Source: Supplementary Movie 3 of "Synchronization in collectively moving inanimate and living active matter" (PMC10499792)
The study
The authors grow human aortic endothelial cells on disk- or ring-shaped adhesive patterns, film how neighbouring cells move, and ask how actin dynamics, cell-cell junctions and myosin relate to that movement.

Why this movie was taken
It compiles several experiments on small groups of cells. The text cites it for three cells on a ring with a fluorescent actin reporter (Lifeact-GFP), and for treatments: CK666 (100 µM, Arp2/3 inhibitor), EGTA (2 mM, removes calcium to disrupt cadherin junctions) and Blebbistatin (80 µM, myosin II inhibitor), each later removed. The order of sections before the last is not certain. The last section is labelled Blebbistatin: greyscale, four patterns in rows, columns Before, While and After treatment, scale bar 100 µm, clock in hh:mm. The imaging mode of these greyscale panels is not stated. The clock may restart between sections and panels; the frame interval is not stated.

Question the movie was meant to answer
How do confined cells move relative to one another, and does each treatment or its removal change their movement?

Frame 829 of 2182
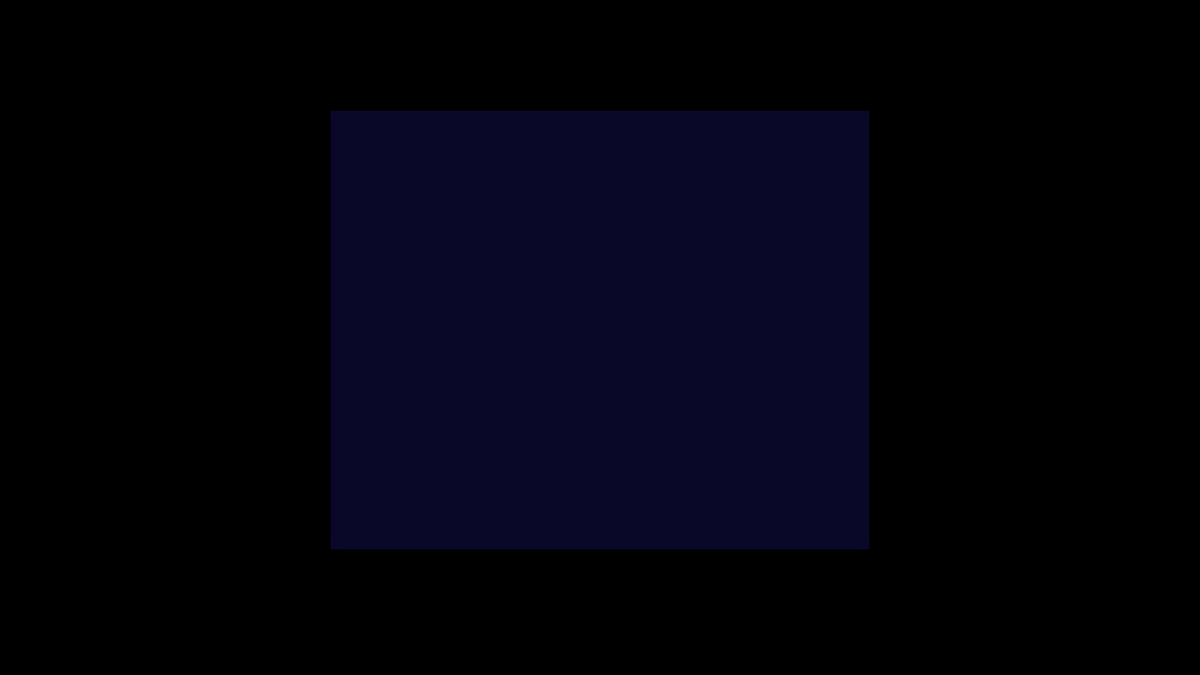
Human aortic endothelial cells line the body's largest artery, and here a few of them share a disk- or ring-shaped adhesive island that they cannot leave, so any migration has to take place past or along with their neighbours. In endothelial cells generally, Arp2/3 builds branched actin that pushes lamellipodia forward, myosin II pulls on actin bundles to retract the rear and tension the cortex, and VE-cadherin, which needs extracellular calcium to bind, couples each cell's actin to the next. Neighbours can therefore crawl, pull and steer one another, and on a closed track this may become shared rotation or sliding past each other. The experiment removes these parts one at a time: CK666 blocks branching, EGTA loosens cadherin contacts and Blebbistatin stops myosin II. Washing each one out then tests whether movement depends reversibly on that part.

The state of the cells cannot be read yet. This frame holds only an empty, uniform panel, with no cell, actin signal, label or clock, most likely a gap between sections of the compilation. The blank says nothing about cell loss or a drug effect, and it does not reveal which treatment comes next, so the baseline for movement must come from later frames.

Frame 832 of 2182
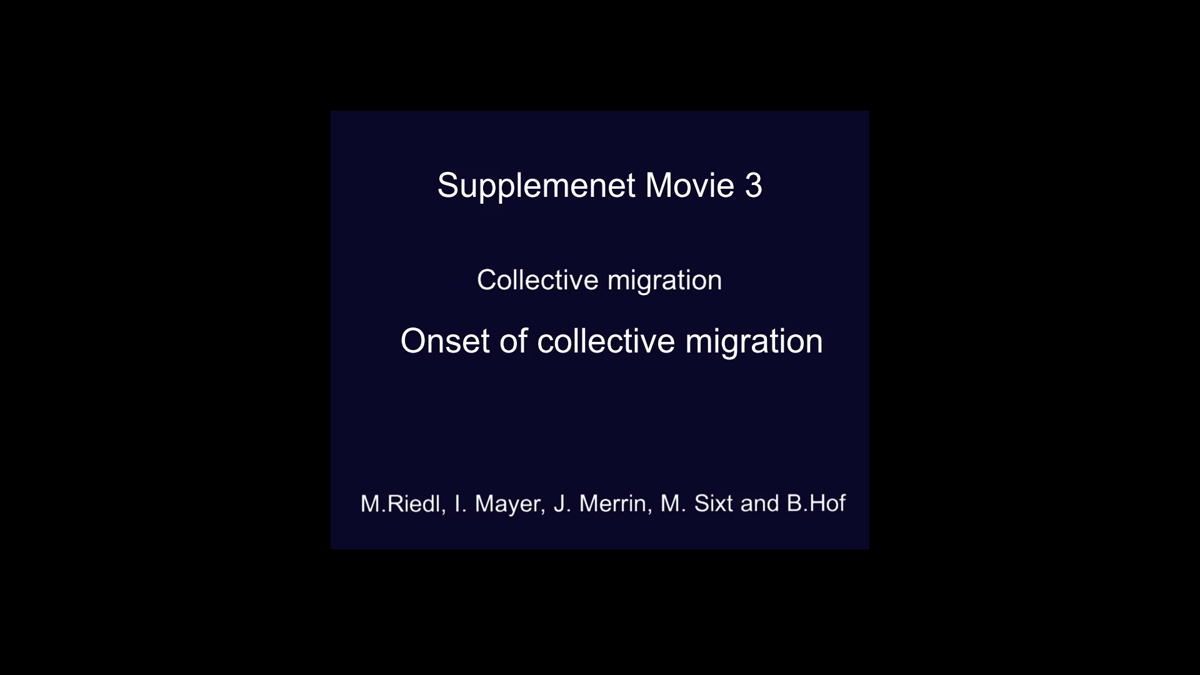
No cell is in view yet, so this interval adds nothing about how the endothelial cells move. The empty panel in my last note was the background of a title card, which now reads "Onset of collective migration".

That title points to a switch in cell behaviour, although it is the authors' label and not evidence. In other confined epithelial and endothelial groups, cells often start out polarised in different directions, jostling and reversing, until their fronts and rears line up around the pattern and they circulate together. Contact with a neighbour can help by suppressing protrusion at one end of a cell while tension through the cadherin junction orients the next. If that happens here, opposed movements should give way to a shared, lasting direction. Cells merely drifting past one another, or briefly moving the same way by chance, would not qualify.

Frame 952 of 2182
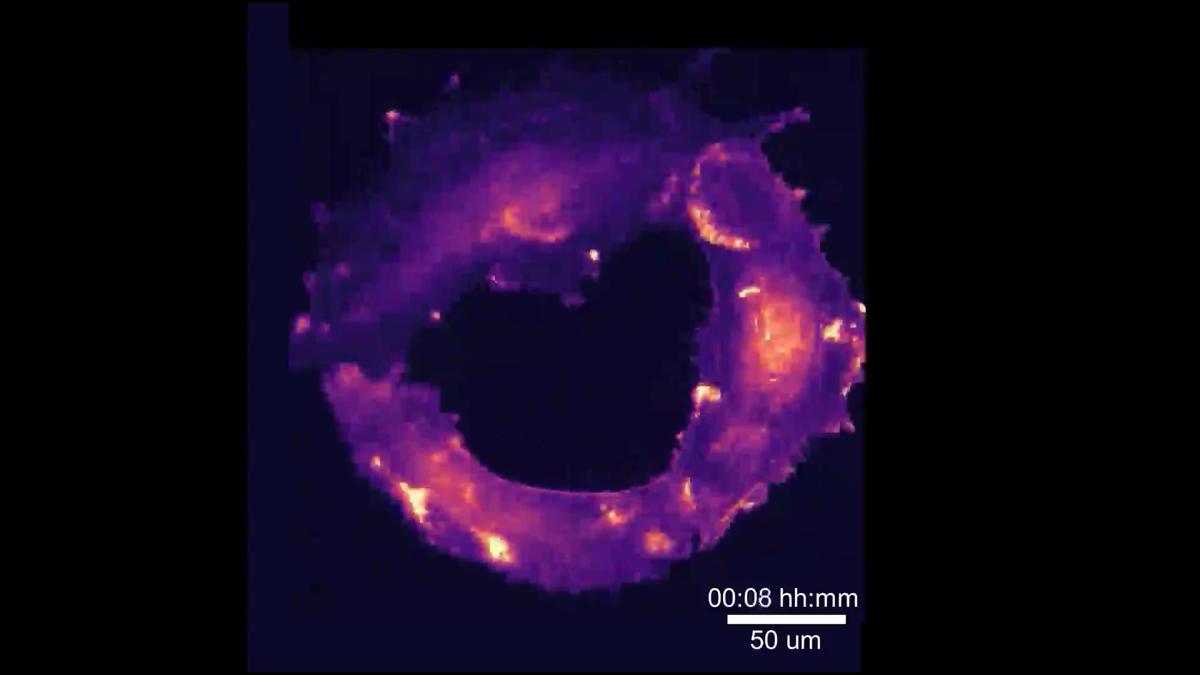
The endothelial cells are now in view, joined into a nearly continuous band around an empty centre, so each cell can press on a neighbour at either end. This is probably the three-cell Lifeact-GFP ring, where signal reports F-actin, although the cell borders are hard to trace. The upper cell is dimmer overall, which may only mean it expresses less reporter.

Actin is uneven within the cells. A curved, actin-rich rim on the upper right, near where two cells seem to meet, could be a ruffle pushing against the neighbour or actin gathered at a junction. Bright patches along the margins may be ruffles or adhesion-linked actin, and the outer spikes filopodia or retraction fibres. The lower cell's smooth, concave inner edge suggests a tensed actin cable, probably pulled by myosin II.

At 00:08 this is a starting state: with no earlier view of these cells, neither shared direction nor a front and rear can be assigned.

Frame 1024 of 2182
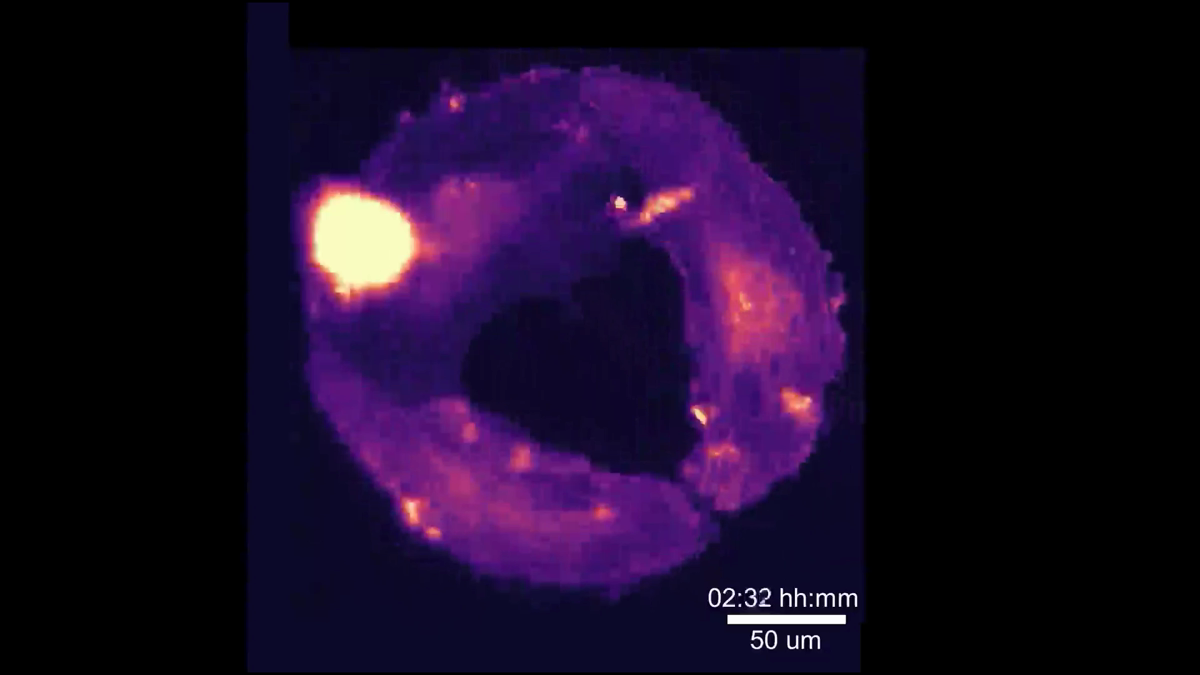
The three cells are renegotiating their contacts, with no clear shared rotation yet. The right-hand cell extends a tapering front along the outer rim over the top, past the dim upper cell. The dim cell's body meanwhile slides about 20° counterclockwise as it spreads into the empty centre. The lower cell's body stays put, and at the left contact it reaches up the outer edge toward the dim cell, so protrusions still oppose one another.

Actin-rich arcs and rings form, change shape and vanish in all three cells, from a ring in the lower cell at 00:24 to patches at 02:24. They resemble circular dorsal ruffles or actin waves, probably Arp2/3-driven. The rim noted earlier at the upper-right contact was equally short-lived, favouring a ruffle over a stable junction. The lower cell's smooth concave inner edge has bulged inward, suggesting that protrusion there now outweighs contractile tension.

The intense round body appears only at 02:32. All three cells remain spread, so it is probably a rounded, reporter-rich cell drifting in rather than one of them dividing.

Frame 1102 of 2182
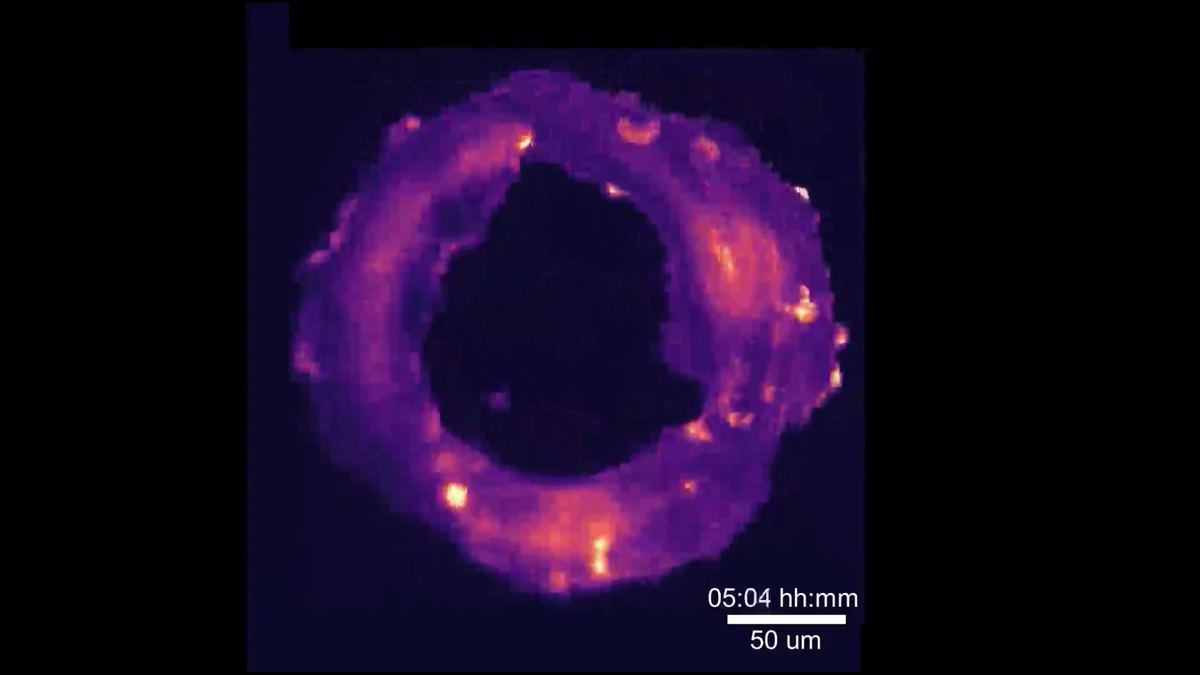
The three cells now appear to be settling into one direction, counterclockwise around the ring, the first sign of shared rotation here. The decisive step is at the left contact: the lower cell's opposing tip stays along the outer edge until about 03:20, then withdraws by 03:52 as the dim cell extends down into that space. An actin-rich patch marks the withdrawing end, fitting myosin-driven rear contraction, although ruffling at the contact could look similar. The lower cell then shifts rightward and extends past the right-hand cell's lower end, while that cell's tip continues over the top.

The dim cell stays broad until 04:16, then by 04:40 clears the centre and lengthens into an arc with an actin-rich band, probably contractile bundles. Short-lived arcs and rings continue, so wave-like ruffling persists during alignment.

The intense round body is gone by 02:56 with all three cells intact, supporting a drifting cell. Persistence must still show that this is lasting rotation.

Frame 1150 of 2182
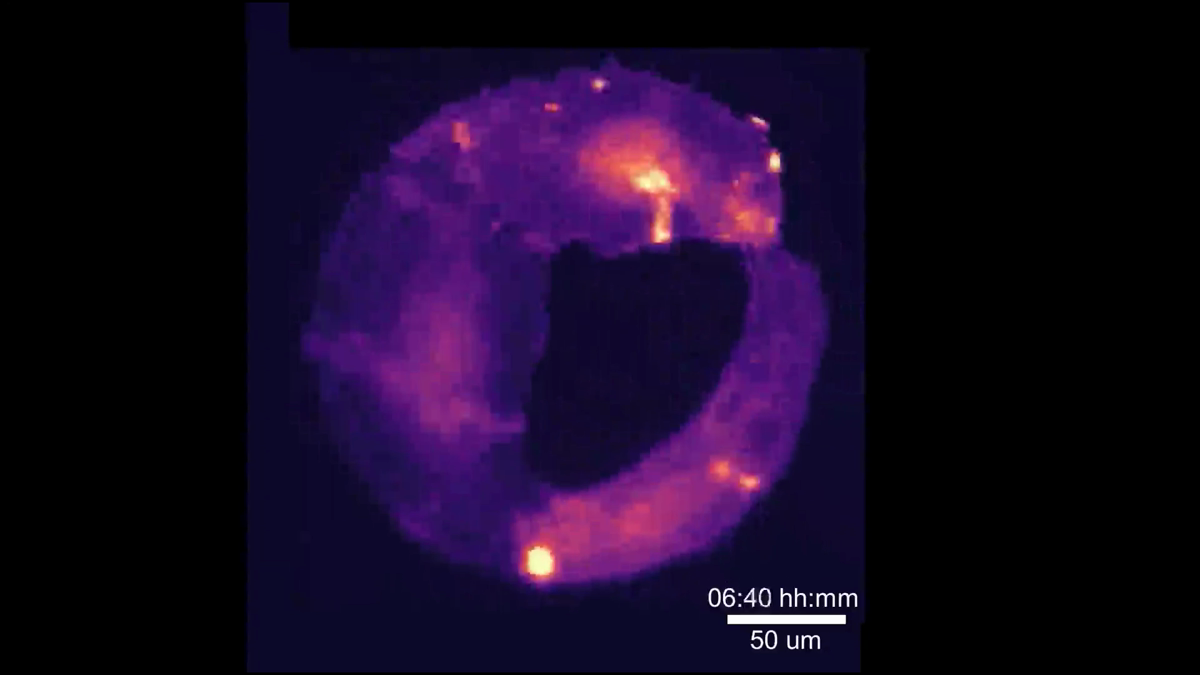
The three cells now share a direction: each moves counterclockwise as its neighbour's rear withdraws, which strengthens the case for collective rotation. The former right-hand cell's actin-rich body reaches the top, roughly an eighth of a turn in 96 minutes. Its rear draws up the right side while the lower cell's front extends steadily into the vacated track. The lower cell's own rear, marked by a recurring actin-rich spot, shifts along the bottom as the dim cell spreads in behind it.

Synchronised contacts suggest that each cell senses its neighbour, probably through cadherin junctions, but Lifeact cannot tell whether followers push or are pulled. Actin gathering at trailing ends fits myosin-driven retraction, although short-lived rings and ruffles also appear elsewhere, so local bursts alone do not set direction.

The dim cell's narrow, banded shape was temporary: it broadens over the centre from 05:20 while continuing onward, so rotation does not require a slender shape. No cell has completed a lap yet.

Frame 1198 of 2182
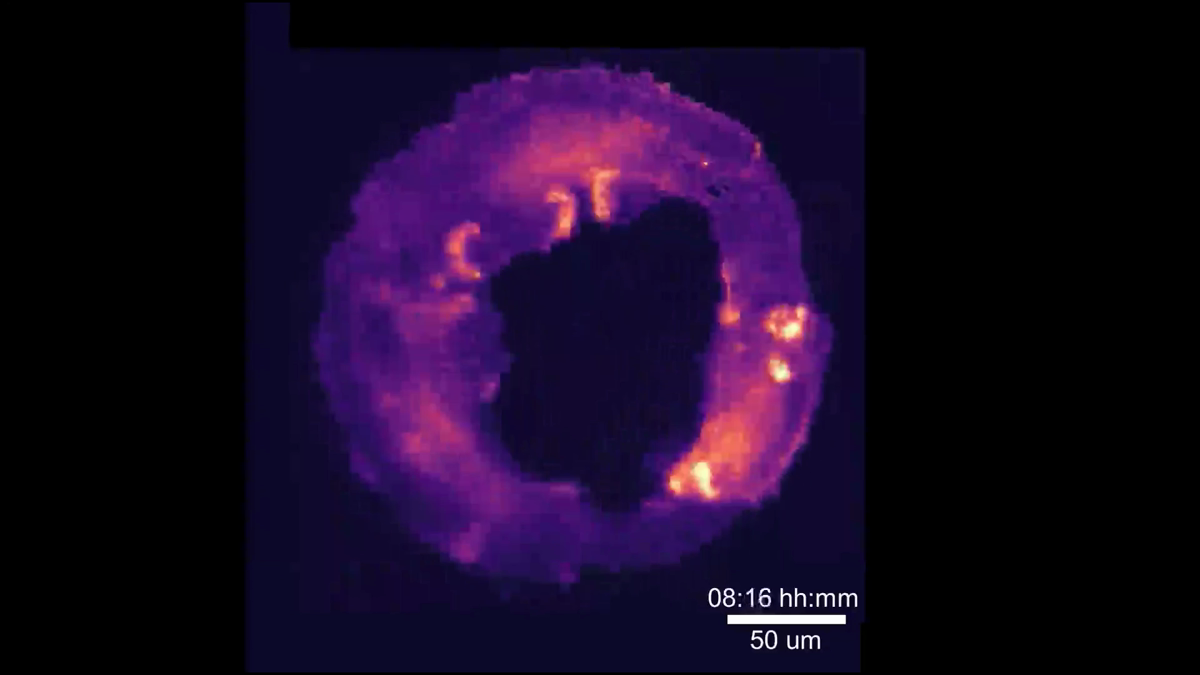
The three cells keep circulating counterclockwise, so the shared direction now outlasts several rounds of ruffling and a near-break in the train. At 06:48 the upper-right contact gapes almost fully open between the top cell's rear and its follower's front, yet by 06:56 it is bridged again. A smaller notch opens there at 08:00 and is largely closed by 08:16. Continuous wide contact is therefore not needed from minute to minute, although a thin tether may survive unseen.

The lower cell's rear advances from the bottom to the lower right, roughly an eighth of a turn or about 40 µm per hour, while the dim cell extends along the track behind it. The intense actin spot at that rear disperses only briefly, around 07:44, and a compact focus is back by 07:52. Retraction continues throughout, so a bright focus may come in pulses and is not needed at every moment.

The dim cell clears the centre again while its front advances, so spreading inward and moving round the ring seem separable. Brief actin arcs recur along inner edges and mid-cell, probably Arp2/3-driven waves, without reversing any cell.

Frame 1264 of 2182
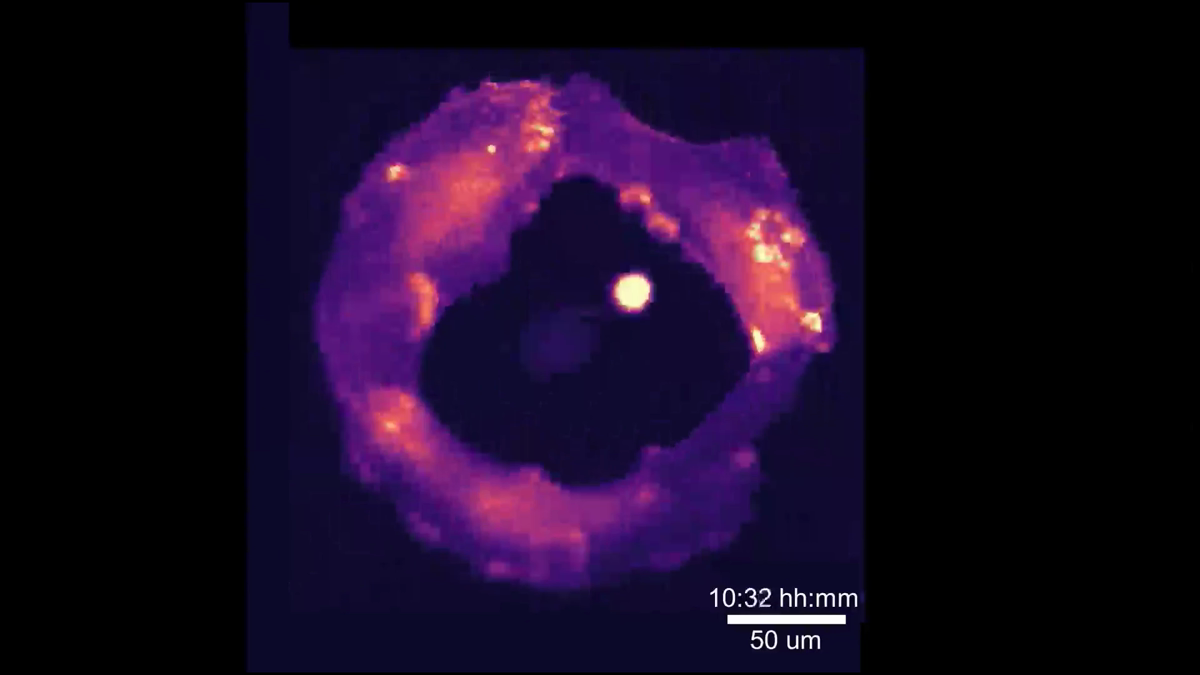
The three cells keep circulating counterclockwise as a linked train: over these 136 minutes each moves roughly another eighth of a turn. The former lower cell's rear climbs from the lower right to the right side, about 30 µm per hour, while the top cell's body moves to the upper left and the dim cell's to the bottom.

The dim cell now gives a clue to coupling. While it still fans into the centre, its front thins from 09:12, and by 09:28 only a narrow bridge touches the retreating neighbour. That front then widens, and by 10:08 the cell hugs the track again. The bridge suggests adhesion under tension, probably cadherin-based, with protrusion catching up later. A similar concave outer edge at 10:32 marks the stretched front half of the cell ahead.

The rear actin focus disperses around 09:04 and is back by 09:12, as brief a lapse as the one in the previous interval. Actin also lines the top cell's trailing contact, so repeated pulses of myosin-driven retraction are plausible, but Lifeact does not show myosin activity.

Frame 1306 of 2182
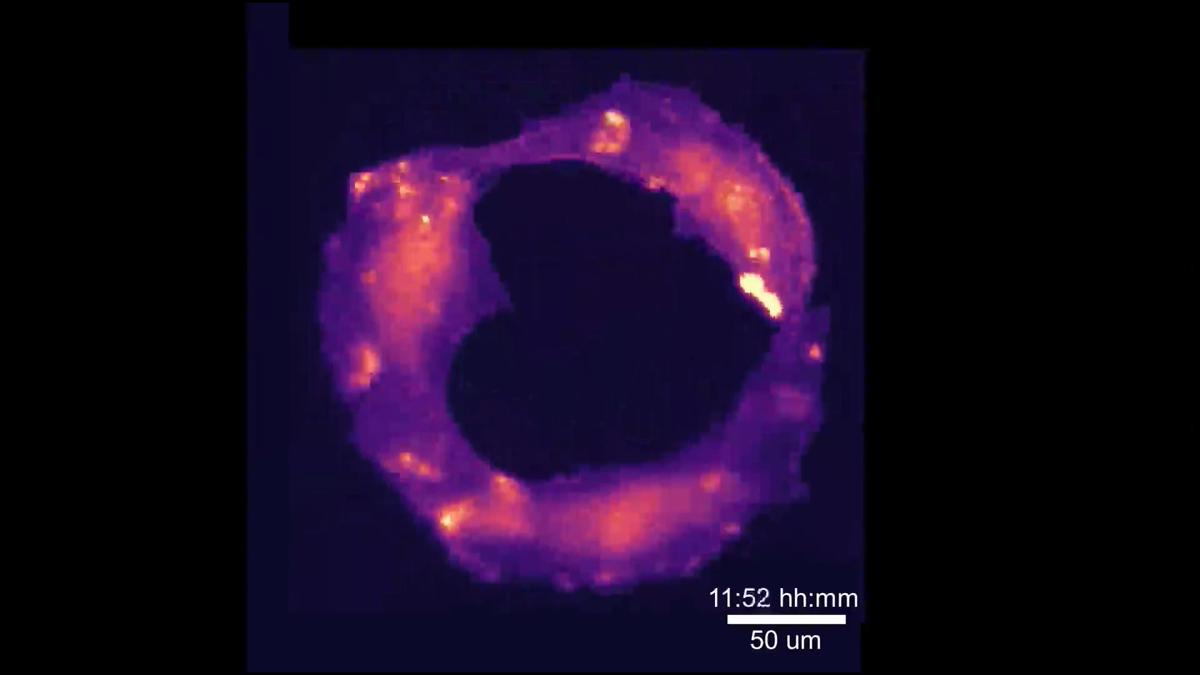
The three cells keep circulating counterclockwise, but their contacts now stretch in turn, as though each leader retracts before its follower has refilled the track. At the right contact, the leading cell's rear pulls away until only a thin strand joins it to the dim cell at 11:28. The dim cell's front then rebuilds along it by 11:36 and widens by 11:52. Meanwhile the upper-left cell's rear withdraws roughly 60 µm in 80 minutes, and its follower's front is drawn into a slender bridge across the top. This recurrence at a second contact strengthens the idea of adhesion under tension, probably through cadherin, although the bridge could also be a protrusion lagging behind.

The right-hand cell's rear actin focus condenses from 10:48 and persists, fitting sustained contraction there, yet that end advances only modestly, so a bright focus does not predict speed. In the upper-left cell, an actin arc at the inner edge at 11:28–11:36 gives way to a thin inward lamella, consistent with a branched-actin wave driving local protrusion without redirecting the cell.

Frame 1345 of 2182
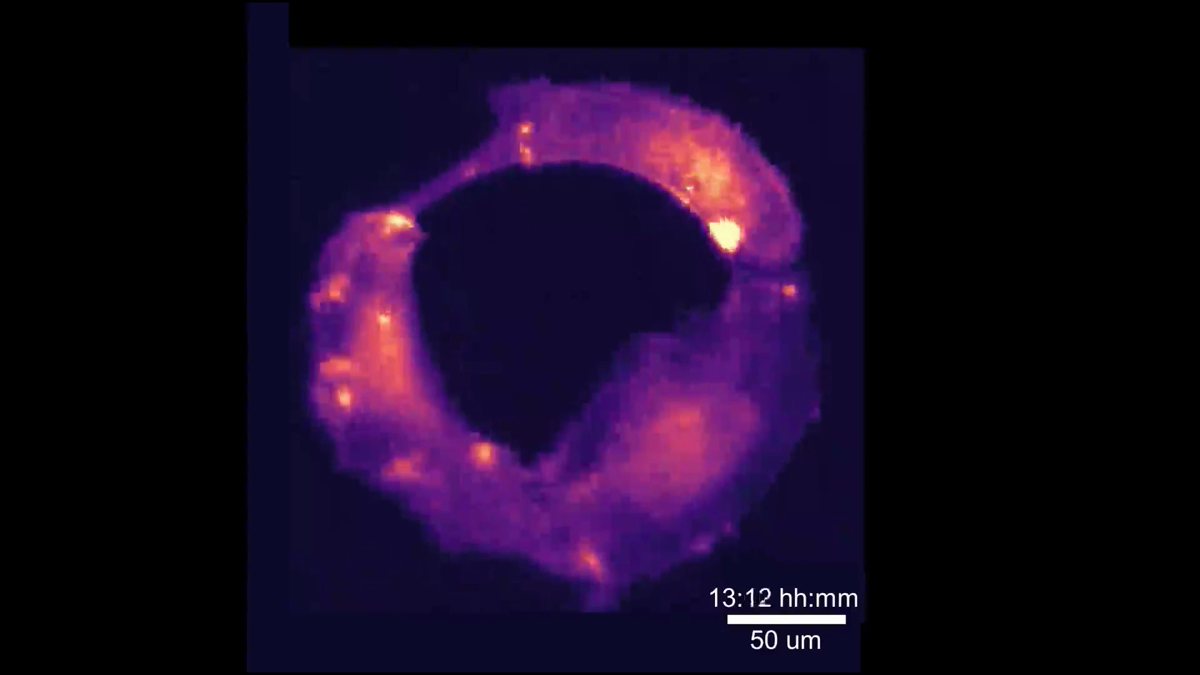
The three cells keep circulating counterclockwise, but their fronts outpace some of their rears. The left cell's front advances about 60 µm along the bottom as the dim cell's rear withdraws, while its own rear recedes only about 30 µm, so it lengthens. In the top cell, a broad lamella moves about 40 µm forward, most of it after 12:32, and partly refills the stretched contact; a thin strand still joins it to the left cell's rear. Its persistence through this advance supports a tethering adhesion, probably cadherin-based. Actin flares intermittently where it attaches, as expected if it bears pulsatile tension, though ruffling could do the same.

From 12:24 the dim cell spreads a wide, actin-poor sheet over the centre, its body following inward, while its front stays close behind the top cell's rear. This third inward expansion again leaves direction unchanged. Brief zigzag actin structures in the top cell, such as at 12:56, also fail to redirect it.

